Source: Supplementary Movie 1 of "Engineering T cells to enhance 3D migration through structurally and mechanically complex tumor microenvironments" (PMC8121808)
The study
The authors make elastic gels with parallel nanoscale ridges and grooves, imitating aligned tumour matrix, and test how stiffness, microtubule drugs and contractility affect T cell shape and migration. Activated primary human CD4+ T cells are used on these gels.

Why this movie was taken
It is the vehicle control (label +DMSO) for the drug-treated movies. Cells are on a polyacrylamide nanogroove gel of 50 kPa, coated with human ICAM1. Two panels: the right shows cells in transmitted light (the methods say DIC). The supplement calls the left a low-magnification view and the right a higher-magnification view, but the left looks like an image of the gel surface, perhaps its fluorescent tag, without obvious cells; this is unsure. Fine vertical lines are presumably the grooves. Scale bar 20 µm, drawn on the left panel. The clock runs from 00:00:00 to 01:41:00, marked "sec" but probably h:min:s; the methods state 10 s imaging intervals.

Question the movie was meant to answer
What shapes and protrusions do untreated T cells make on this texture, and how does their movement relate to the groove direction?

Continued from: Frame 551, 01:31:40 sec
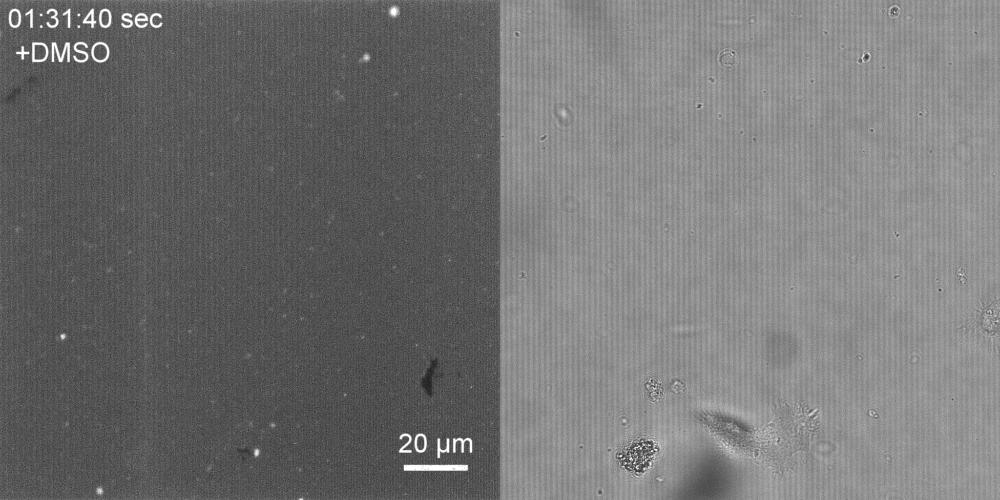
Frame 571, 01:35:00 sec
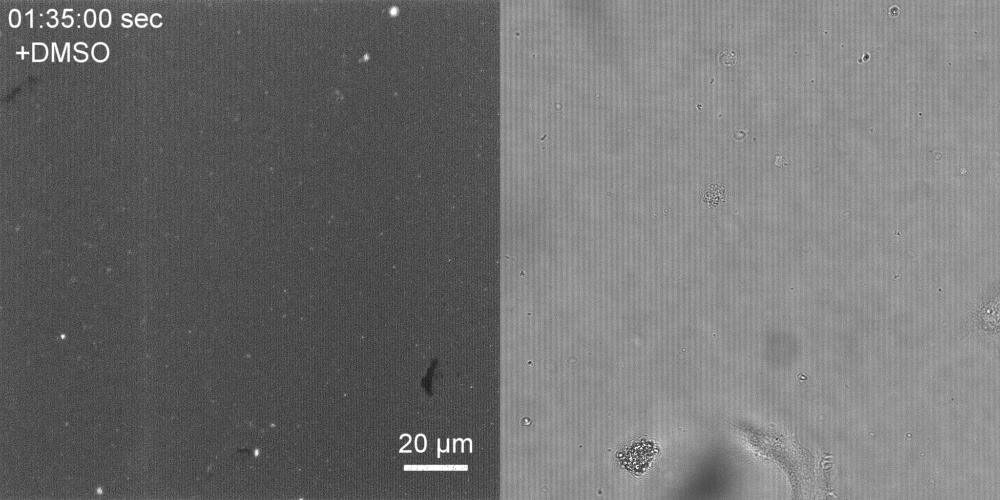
The flat T cell abandons its course across the ridges and turns back along them, by changing which part of its front stays active. The fan first bears ragged projections both ways along the grooves; the flank away from the field edge then withdraws while the opposite one extends, and by 01:35:00 that front is leaving the field. This probably reflects competing Arp2/3-driven protrusions, as in the earlier central cell. The rear advances only about 13 µm, still mostly across the ridges, so the cell bends into an arc. Its smooth inner edge suggests tension between two adhesive ends. The arc runs round the dark feature, but the cell had earlier spread onto that feature, so a forced detour is only one reading; groove guidance could also explain the turn.

The granular body beside the clump has moved about 64 µm, mainly along the grooves, without visible protrusions, alongside its small neighbour, consistent with drift. It had stayed attached until the flat cell pushed against it, so the cell probably worked it loose and the medium then carried it off. The far-edge cell changes shape without leaving, and the clump stays put.

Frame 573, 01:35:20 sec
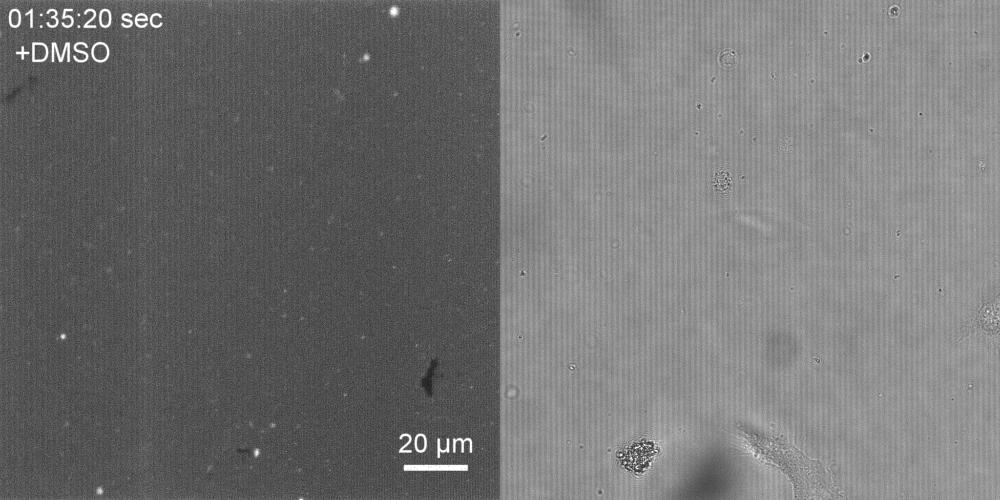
The flat T cell holds its rear in place while the body behind its departing front widens and straightens, so the turn along the grooves looks less settled than I described. The tapered rear barely moves in 20 s, but the edge facing across the ridges bulges a few micrometres outward (if the scale applies), changing the tight arc into a broader, oblique band. Actin-driven spreading on that flank, or relaxation of tension between the two adhesive ends, could explain this while LFA-1 still holds the rear. The front is out of view, so its current heading is unknown.

The granular body moves about 5 µm, mainly along the grooves, and several small bodies far from the cell move similarly in the same direction, further supporting drift in the medium. The far-edge cell changes little and the clump stays put. The gel-surface panel shows no detectable distortion, but at this resolution that does not rule out cell traction.

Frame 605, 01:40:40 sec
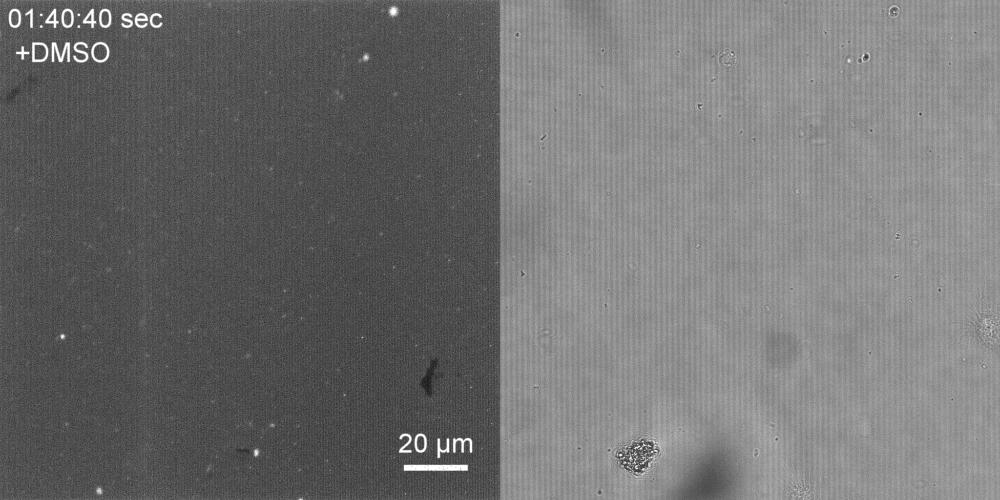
The flat T cell releases its anchored rear and draws it out of view, following the departed front obliquely: about 17 µm along the grooves and a similar distance across them (if the scale applies). The rear barely shifts until about 01:36:00, advances roughly 11 µm in the next 80 s, slows, then moves faster again. This stepwise release suggests LFA-1 bonds at the rear yielding in turn to myosin II contraction. The bulged flank narrows as the body leaves, so the spreading I noted was transient. By 01:40:40 only a small fringed, granular part remains visible.

The far-edge cell expands into a smooth, rounded form around 01:37:20-01:38:40, then shrinks and again shows radiating spikes. Spikes left as the margin withdraws favour retraction fibres, though small new protrusions remain possible.

The granular body leaves along and somewhat across the grooves at about 20 µm/min without protrusions, passing a stationary ring-shaped body, as expected for drift past something attached. The clump has not moved.

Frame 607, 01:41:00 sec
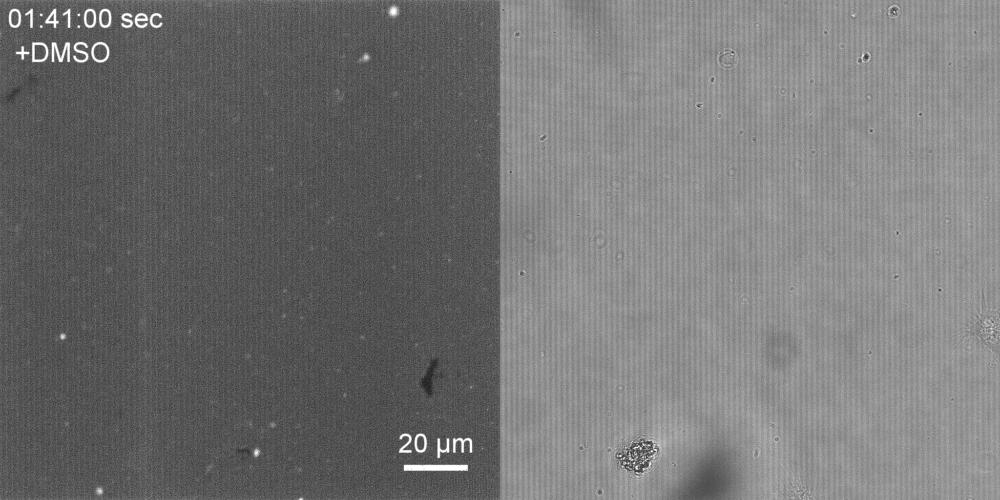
The T cells barely change over these last 20 s. The flat cell's remaining granular, fringed part stays at the field edge instead of following the rest of the cell out, consistent with another pause in its stepwise rear release, probably with LFA-1 bonds still holding. The far-edge cell keeps its radiating spikes without clear displacement. Surface specks blur slightly, so a small focus shift could explain any apparent change in spike length. The clump and ring-shaped body stay put, while several tiny bodies appear or vanish, as expected for drift or that focus shift.

Across the movie, untreated T cells make broad, fringed lamellae, narrow arms and tapered rears, and repeatedly replace their active front. Their longest runs follow the grooves, but they also cross them, stall and turn, so the texture biases migration without dictating it. Contraction, adhesion and microtubule control were inferred here, not imaged; the drug-treated movies must test them.

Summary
Activated T cells crawl on ICAM1-coated ridges by extending actin-rich fronts and drawing their rears after them. LFA-1 grip, Arp2/3-driven protrusion and myosin II contraction probably drive this, but none was imaged. At 00:00:00 the cells already differ: one spreads a fan across the grooves, others are compact, and some touch. By 00:05:40 the fan has split into competing lobes, and one partner of a pair trails on a stretched neck; the pair has separated by 00:18:20. One cell rounds up at about 11 min, stalls for seven minutes, then respreads and moves off in runs and pauses, along the grooves and then across them. Another touching pair travels mostly along them until a third cell meets it head-on and passes through; the pair stalls from about 01:00 to 01:05. From 01:09:00 that flat cell follows the grooves, splits its front by about 01:28, crosses them by 01:31:00, bends back by 01:35:00, then leaves obliquely as its rear releases in steps. Several unspread bodies apparently drift, partly across the ridges, so their motion is not evidence of guidance.

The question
The movie answers this partly. Shapes and protrusions are clear: untreated T cells make broad, fringed lamellae (00:00:00, 00:05:40), elongated bodies with ruffled fronts and tapered rears (01:09:00), narrow arms and necks, and sometimes round up. Protrusions face along or across the grooves (01:31:40), and the active front usually predicts travel. The longest runs follow the grooves (00:20:40–00:22:40, 00:43:40–00:56:20, 01:09:00–01:20:20), but cells also cross them (00:02:20, 00:23:00–00:24:00, 01:31:00). This suggests a bias, not confinement. It fits work on cancer cells, in which Arp2/3-dependent lamellipodia spreading over the ridges compete with aligned protrusions and weaken contact guidance (PMC6226003). Few cells, contacts, field exits, no flat-gel comparison here and drift that may carry loosely attached cells prevent measuring guidance. Both panels show the same field, so the scale bar applies to the cells. The nearly empty field at 01:41:00 adds little.

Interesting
First, contact has different outcomes. A neck stretches between partners at 00:05:40 and thins to a beaded thread before they part; a head-on meeting stalls a pair at about 01:00; yet one cell apparently crawls over or past another without slowing (00:44:20–00:49:00). Towing through the neck is possible but uncertain; cutting it with a laser while measuring traction would test whether it carries force.

Second, the flat cell's front pulses and changes direction between 01:09:00 and 01:20:20 while its rear follows steadily; later it holds two fronts, loses the one along the grooves, and its rear stalls and releases in steps (01:35:20–01:40:40). Front exploration and rear release may be separately controlled. I am fairly confident of the pattern, not the mechanism. Imaging F-actin, myosin II and LFA-1 together, then locally inhibiting Arp2/3 or myosin II, would test it.

Third, one cell stalls while round, then respreads and crawls on without dividing (00:11:20–00:24:00); it can be followed throughout. It may switch between contractile and adhesive states. Confidence in the sequence is high, in the cause low; RhoA activity and adhesion reporters would test it.

